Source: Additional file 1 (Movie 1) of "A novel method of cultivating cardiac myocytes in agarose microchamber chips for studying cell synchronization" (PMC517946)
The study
The authors melt small holes and narrow channels into a thin (5 µm) agar layer on a chip with a focused 1064-nm infrared laser, place single heart muscle cells in the holes, and study the beating of cells in neighbouring chambers. The cells are ventricular cardiac myocytes from 1- to 3-day-old Wistar rats, purified on Percoll and grown at 37°C on collagen-coated glass.

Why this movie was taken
It is the two-cell case, with one myocyte in each of two adjacent chambers joined by a microchannel. It is a single-panel phase-contrast view; there is no fluorescent marker and no drug treatment. Contraction is seen as a change in the outline or size of a cell. The authors analysed cell size every 1/30 s, but the time step of this file, its playback speed, the time in culture when it was filmed and the scale are not stated. Many frames appear to be duplicates.

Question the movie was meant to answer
Does each of the two cells beat, and how are their beats timed relative to each other over the film?

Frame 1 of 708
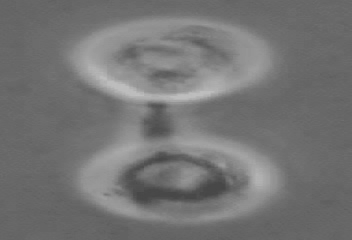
Two neonatal rat ventricular myocytes sit in neighbouring agarose chambers, each held apart from the other except through one narrow microchannel. Cells of this type often beat spontaneously in culture: the membrane depolarises, calcium enters through L-type channels and triggers further release from the sarcoplasmic reticulum, the sarcomeres shorten, and calcium is then pumped away so the cell relaxes. If two such cells touch and form connexin gap junctions, current can pass between them and the faster one can pace the other; without contact, each should keep its own rhythm. The pair therefore tests whether each cell beats, and whether one cell's beats are tied to the other's.

At this moment the two cells differ in form. One has a thick, phase-dense border around a paler centre, suggesting a compact cell with considerable depth at its margin. Its partner gives only faint, broken contrast inside its chamber, so it is probably flatter and more spread, though it may partly lie out of focus. Dense material occupies the channel between them; it could be a cell process or just the optics of the channel, so contact is unproven. A single frame cannot show whether either cell is contracted or relaxed.

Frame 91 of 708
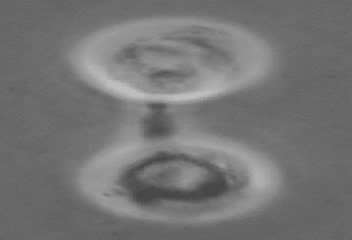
Both myocytes beat in this interval, each at its own time. The compact cell twitches once, starting near frame 10: its margin away from the channel thins in the middle and gathers into two dense masses, and is nearly back to its thick, continuous form some ten file frames later. Its partner stays still through that twitch, then contracts twice, starting near frames 34 and 65, with its flank patches darkening and spreading while the compact cell rests. This fits calcium release shortening the sarcomeres and calcium removal letting each cell lengthen again. The partner relaxes more slowly, so calcium clearance or cross-bridge detachment may be slower there, although a difference in stiffness or attachment would look similar.

Beats some 25 to 30 file frames apart, with no answering beat next door, mean that neither cell is driving the other here. The end of the channel material nearest the partner shifts a little toward that cell at both of its beats, but not at the compact cell's beat. A process belonging to the partner, or optical change at its chamber edge, could explain this. Either way, contact with the compact cell is not shown.

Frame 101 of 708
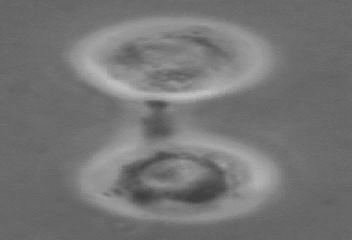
The compact myocyte contracts, and its flatter partner contracts about three file frames later, so the two shortenings overlap for the first time. In the compact cell, the continuous margin on the side away from the channel thins in the middle and gathers into two dense masses, starting near frame 97, and a small dense projection at one flank fades. The partner follows from about frame 99 or 100, its band nearest the channel turning broken and granular. Shortening sarcomeres redistributing the cell's thickness would explain both changes.

The compact cell's outer outline barely shrinks, so adhesions probably hold its edge while the interior shortens.

The delay is real in this film, because each cell's onset is distinct. It could reflect slow or weak conduction from the compact cell, but two independent rhythms will also overlap by chance, and the earlier beats of these cells were clearly separate. The channel material shifts slightly toward the partner as that cell contracts, as it did at the partner's solitary beats, so the shift does not show that the cells are joined.

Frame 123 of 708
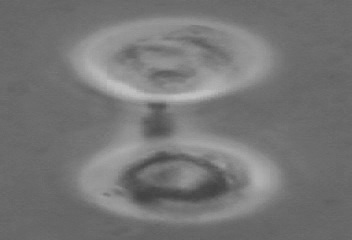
Both myocytes relax from their overlapping beat, the compact cell first. Its two dense masses rejoin into one continuous thick margin, half recovered by about frame 104, and the flank projection regains its density. The partner, which started later, is half recovered only near frame 109, and its granular patch is still settling into a smooth band for several frames more. Both then rest, with no further beat by frame 123.

The recovery fits calcium being pumped back into the sarcoplasmic reticulum by SERCA and out by sodium-calcium exchange, letting cross-bridges detach and cell elasticity restore length. The partner's longer contraction matches its earlier solitary beats, so it is probably a property of that cell or its attachments rather than an effect of its neighbour.

The overlap of one beat is weak evidence of linkage, since the cells' earlier beats did not coincide. The channel material settles back as the partner relaxes, which again ties it to that cell, while gap-junction coupling remains unproven.

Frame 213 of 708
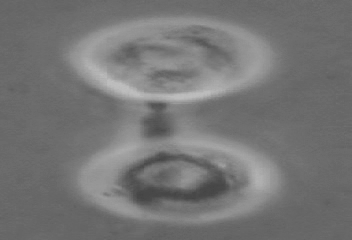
The two myocytes beat out of step. The compact cell contracts near frames 134 and 156, each time gathering its far margin into two dense masses and recovering within some 10 to 15 file frames, and then falls silent. The partner contracts near frames 145, 176 and 203, its band nearest the channel turning granular and its flank patches darkening. At the end the partner is still relaxing from the last of these, with its neighbour at rest. Its activity is therefore a beat of its own, not a trace of an unsampled beat in the compact cell.

The partner's first beat falls about midway between the compact cell's two, some ten frames from either, and neither cell answers the other. Any current passing between them is thus too weak to trigger a beat. The compact cell's intervals so far are uneven, from about 22 to 87 file frames, while the partner's range from about 27 to 45. Isolated neonatal myocytes are known for unsteady rhythms [PMC1164432].

The channel material nearest the partner shifts at all three partner beats and at neither compact-cell beat, so it follows the partner alone.

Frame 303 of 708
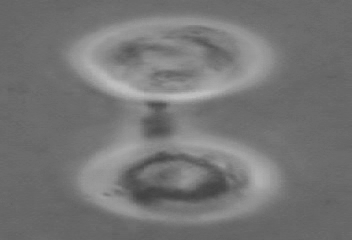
The compact myocyte is silent for the whole interval while its partner keeps beating. The compact cell's margin away from the channel stays thick and continuous throughout, so this is a true pause in contraction. Calcium is probably low, because either its own pacemaking has stalled or no action potential is reaching threshold. The partner contracts five times, starting near frames 225, 247, 262, 279 and 297. Each time its flank patches darken and its band nearest the channel turns granular, and at the end it is relaxing from the fifth beat. Its intervals have shortened to about 15 to 22 file frames, so it now beats faster than before.

This is strong evidence against effective driving in one direction: five partner beats in a row fail to trigger the resting compact cell. Nor does the compact cell visibly deform when the partner shortens, so no pull reaches it strongly enough to see.

The channel material nearest the partner shifts slightly toward it at every beat. That fits a process anchored in the partner, or optical change at its chamber rim, but it is not yet a working connection.

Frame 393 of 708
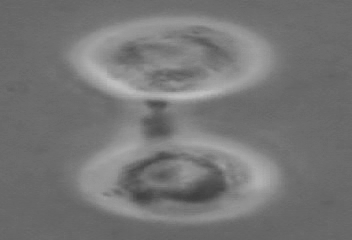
The compact myocyte resumes beating, and by the end both cells contract together. The partner keeps its rhythm, contracting near frames 327, 347, 366 and 393. The compact cell breaks its long silence near frame 345, about two frames before the partner's beat. It does not answer the partner's next beat near 366, then fires alone near 380 while the partner stays relaxed. At about frame 393 both start within the same file frame, the compact cell gathering its far margin into two dense masses as the partner's band turns granular and its flanks darken.

The mixture of near-coincident and solitary beats could be intermittent coupling, with current across the channel sometimes enough to bring the neighbour to threshold and sometimes not. Two independent rhythms drifting past each other would also give some overlaps. The partner had nearly relaxed when it ignored the beat at 380, so a failure of transmission or a lingering electrical refractory period is possible.

The channel material again moves with each partner beat and stays put at the compact cell's solitary beat.

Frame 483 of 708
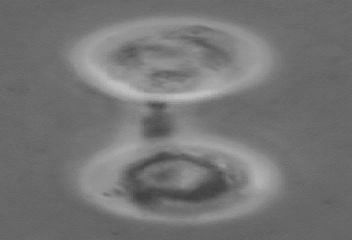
The two myocytes now beat one for one. After relaxing from the beat near frame 393, they contract together near frames 407, 432 and 472. Each time the compact cell's far margin splits into two dense masses as the partner's band nearest the channel turns granular, with onsets less than one file frame apart. At the end both have almost relaxed from the third of these beats. No solitary beat occurs in either cell, in contrast to the mostly separate beating seen until frame 380.

Four shared onsets in a row make chance overlap unlikely and suggest that excitation now crosses between the cells reliably. Current through gap junctions would do this, since depolarisation in one cell would quickly bring the other to threshold; mechanical triggering is less likely but not excluded. The shared intervals vary from about 14 to 40 file frames, so the cells are synchronised without being regular.

The partner still relaxes a little later than the compact cell, as it did when beating alone, so shared timing has not erased the difference in how each cell relaxes. The onsets are too close to tell which cell leads.

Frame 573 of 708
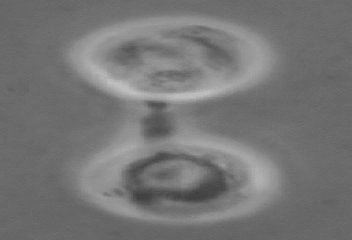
The paired beating continues without a miss. Both myocytes contract together near frames 490, 525, 538, 552 and 567, each a separate twitch with relaxation between, so the compact cell's repeated shortened forms are successive beats rather than one held contraction. The last four come only about 14 file frames apart, after a pause of about 35. Both cells speed up and pause together, as expected if one source of excitation sets the rhythm of both.

With such short intervals the next beat begins soon after relaxation is nearly complete, leaving little time for calcium to be fully cleared, but each cell still returns close to its resting form, which argues against contracture. At the end both are relaxing from the beat near 567. The compact cell is further along, while the partner's band is still granular, because the partner started about one file frame later and relaxes more slowly.

The lag is therefore part of a shared beat and does not indicate a separate rhythm. It is too small, and too variable from beat to beat, to name the compact cell as the leader.

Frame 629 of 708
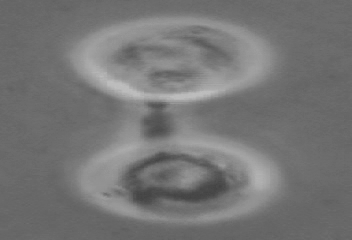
Both myocytes beat together twice more and then rest. The shared contractions begin near frames 582 and 608. In each, the compact cell's far margin gathers into two dense masses while its border toward the channel also thins, and the partner's band nearest the channel broadens and turns granular in step. At the first the compact cell starts about one file frame ahead; at the second the onsets are closer still. Both cells then return to their resting form and hold it to the end.

The quick return fits calcium rising and being cleared within a short twitch. The intervals have lengthened again to about 16 and then 26 file frames, and both cells slow together, which supports a shared source of excitation better than two similar independent rhythms.

The channel material nearest the partner shifts slightly toward that cell at both contractions and returns between them. The same movement accompanied the partner's earlier solitary beats, so it does not by itself explain the synchrony. Current through gap junctions remains an inference.

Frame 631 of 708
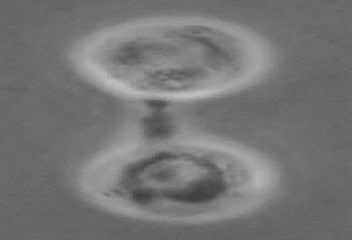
Both myocytes go from rest to a clearly shortened form within two file frames. In the compact cell, the margin facing away from the channel thins and splits into two dense masses, and the border toward the channel weakens. The central spot stands out more, because the cytoplasm around part of it turns paler in phase contrast rather than because the spot itself darkens. Over the same step the partner's band nearest the channel broadens and turns granular. Such an abrupt change fits an action potential releasing sarcoplasmic reticulum calcium throughout each cell, so that sarcomeres shorten almost together.

The partner no longer trails by the two to three file frames seen in the overlapping beats near 97 and 345. Those lags were real, so either the earlier overlaps were chance or conduction between the cells was slower then. Current crossing gap junctions would normally take only milliseconds, too short to see here, so the leader remains unknown. The channel material's end shifts toward the partner as at its other beats, a small but repeatable movement that fits a process attached to that cell.

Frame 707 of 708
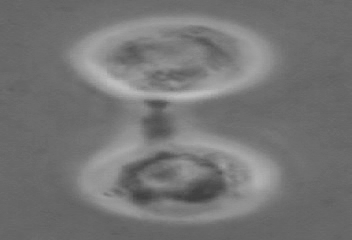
Both myocytes relax together, beat together once more near frame 672, and end the film in another shared contraction that begins near frame 705. In each beat the compact cell's far margin thins into two dense masses as its border toward the channel weakens, and the partner's band turns granular in step. The rests between them are long, about 42 and then 33 file frames, and neither cell beats alone in either. Calcium has therefore been cleared and released in both cells on the same schedule.

The end of the channel material nearest the partner shifts slightly toward that cell at both contractions and returns at rest. A process attached to the partner may be tugged as it shortens, though optical change at the chamber edge could look similar.

Both cells beat. They began with separate rhythms, including a long silence in the compact cell, and from about frame 393 every beat has been shared. Gap-junction coupling that became effective is the likeliest explanation, but the film shows neither cell contact nor which cell leads.

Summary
Two neonatal ventricular myocytes beat in neighbouring agarose chambers, first independently and then together. From other work, depolarisation admits calcium, the sarcoplasmic reticulum releases more, and sarcomeres shorten until calcium is cleared; gap junctions, if present, let one cell trigger the other. Times are file frames because the real time step is unknown.

Until about frame 380 each cell keeps its own rhythm. The compact cell beats near 10, 97, 134 and 156, is silent for almost 190 frames, then beats near 345 and 380. Its partner beats 14 times in this period, at intervals of 15 to 45 frames, including eight beats during the compact cell's silence. Only the beats near 97 and 345 nearly coincide, with the partner two to three frames later, and chance could produce that many. From about 393 both cells share every beat, 14 in all.

When shortened, the compact cell's far margin gathers into two dense masses, while the partner's flank patches darken and its channel-side band turns granular. The partner relaxes more slowly. The resting form keeps returning, so neither cell shows lasting contracture.

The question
The movie answers the question. Both cells beat: compare rest at frame 131 with the compact cell alone at 137, the partner alone at 147, and both at 395, 435 and 633. Their timing changes from unsynchronised to one for one at about frame 393, after which onsets differ by no more than about 1.3 file frames. The shared rhythm is still uneven, at 14 to 42 frames. Its mean interval, 24 frames, is close to the partner's earlier 25 and far from the compact cell's earlier 74. The pair thus runs near the pace of the faster and less variable cell; a published model favours the more stable cell of a pair as pacemaker [PMC5684290]. The lag is too small to show a leader. Related work from the same group reports synchrony about 90 minutes after first contact [PMC1164432], so this film probably catches only the final step. Beats per second cannot be given, and synchrony alone does not prove electrical coupling.

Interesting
First, synchrony appears abruptly: a solitary compact beat near 380 is followed by unbroken pairing from 393. Coupling may have just passed the strength needed to bring the neighbour to threshold. I am confident of the change and moderately confident of gap junctions as the cause. In the companion four-chamber film, two pairs beating at different times also fall into step partway through. Reversible gap-junction block with voltage or calcium imaging should return the cells to separate rhythms.

Second, the partner's end of the channel material shifts toward that cell by about one-twentieth of the channel's length at the partner's beats, alone or shared, but not when the compact cell beats alone. A process of the partner may lie in the channel, though chamber-edge optics could look similar. The partner's solitary beats do not visibly deform the compact cell, which weakens a simple mechanical pull as the link. Small forces are not excluded, since neonatal myocytes can be paced mechanically, with entrainment taking minutes [PMC5797104]. Membrane and connexin-43 labelling, or cutting the channel material, would test this.

Third, the compact cell redistributes its thickness with little change in its outer outline. Adhesions may hold its edges while its interior shortens, so cell size could underestimate contraction. Its central spot stands out in contraction because part of the surrounding cytoplasm turns paler, not because the spot darkens. I am fairly confident of the shape change, less so of the cause; traction-force imaging with labelled sarcomeres would test it.

